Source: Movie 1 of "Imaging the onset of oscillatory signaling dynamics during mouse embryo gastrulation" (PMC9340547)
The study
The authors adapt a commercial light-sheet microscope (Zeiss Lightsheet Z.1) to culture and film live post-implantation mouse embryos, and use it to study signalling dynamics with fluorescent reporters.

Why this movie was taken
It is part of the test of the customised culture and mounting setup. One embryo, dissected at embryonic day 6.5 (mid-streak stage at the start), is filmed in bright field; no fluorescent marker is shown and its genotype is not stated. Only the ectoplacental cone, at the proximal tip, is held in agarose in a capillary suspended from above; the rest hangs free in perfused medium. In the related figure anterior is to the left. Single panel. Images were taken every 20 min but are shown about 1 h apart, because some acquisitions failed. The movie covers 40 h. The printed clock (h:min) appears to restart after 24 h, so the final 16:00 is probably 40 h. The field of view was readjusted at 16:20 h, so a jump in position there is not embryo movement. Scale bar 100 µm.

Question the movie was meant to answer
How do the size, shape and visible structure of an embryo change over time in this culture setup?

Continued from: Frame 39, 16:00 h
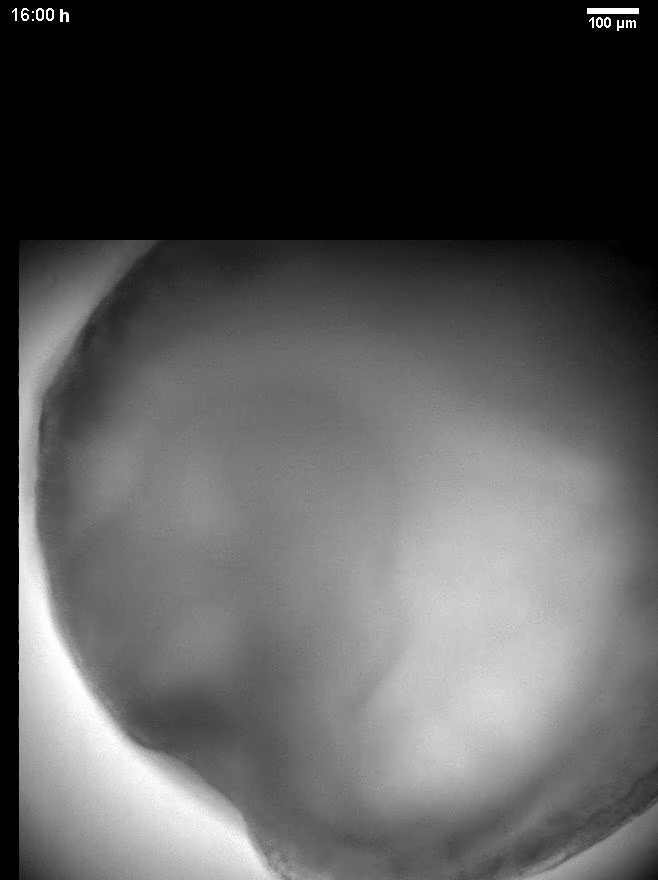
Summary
The egg cylinder grows by epiblast proliferation and by gastrulation, in which the streak supplies mesoderm and endoderm. Extraembryonic mesoderm helps form the exocoelom, amnion and allantois, and fluid probably inflates the cavities. Later times assume the clock restarted at 24 h.

At 00:00 the embryo is a compact cylinder about 220 µm wide, with a slit-like proamniotic cavity. By 05:00 the slit has opened into a cup. By 09:40 the extraembryonic region has swollen and smoothed, and a pocket first seen at 07:00 has grown into a second compartment, probably the exocoelom. By 15:00 a curved partition, probably the amnion, separates a large exocoelom from the amniotic cavity, and a posterior mass, probably the allantoic bud, projects by 16:00. Width reaches about 610 µm at 21:00 and 1,000 µm at 29:20, when a thick anterior wedge suggests an early headfold. By 34 h the width exceeds 1,150 µm and the wedge is bulkier. At 37:20 the distal wall shows a few blocks that are probably the first somites. In the final hour the yolk sac side moves far more than the distal end, and the anterior mass shows a rounded crest, as a headfold would.

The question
The movie answers the question partly. Growth is clear: visible width increases at least fivefold, well shown at 00:00, 15:00, 21:00 and 29:20. The change from cylinder to multi-cavity embryo is also clear, with the presumed amnion and amniotic cavity best seen at 15:00 and 21:00. Cavities stay inflated and no collapse is seen, so culture supported sustained growth.

Structural identities are less certain. The allantoic bud is probable from 16:00, the headfold is tentative from 29:20 and better supported by 40 h, and somites are tentative at 37:20. Length is confounded by emergence from the mount. Late focus loss, rotation and cropping hide heart and chorion contact and prevent a somite count. One embryo without an in utero comparison cannot establish normal developmental rate.

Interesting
1. The amniotic cavity widens without gaining depth from 16:20 to 24:20, then apparently deepens by 39 h. Exocoelomic pressure on the amnion might limit early deepening. The shape change is moderately certain, the cause a guess. Draining the exocoelom or inhibiting ion pumping, with three-dimensional volume measurements, would test it.

2. The probable allantoic bud enlarges without clear elongation. It may first accumulate cells at its base, elongate out of view, or be delayed in culture. Confidence is low to moderate. A Brachyury or Tbx4 reporter, filmed from several angles and compared with stage-matched uncultured embryos, would distinguish these.

3. A translucent layer outlines the anterior and distal wall at 24:20 and 29:20, and separates from it locally. It could be endoderm lifting from underlying tissue, a culture effect, or an out-of-focus flank. Confidence is low. An endoderm reporter such as Afp-GFP, combined with membrane labelling and laminin staining, could identify it and show whether basement membrane attachment is lost.

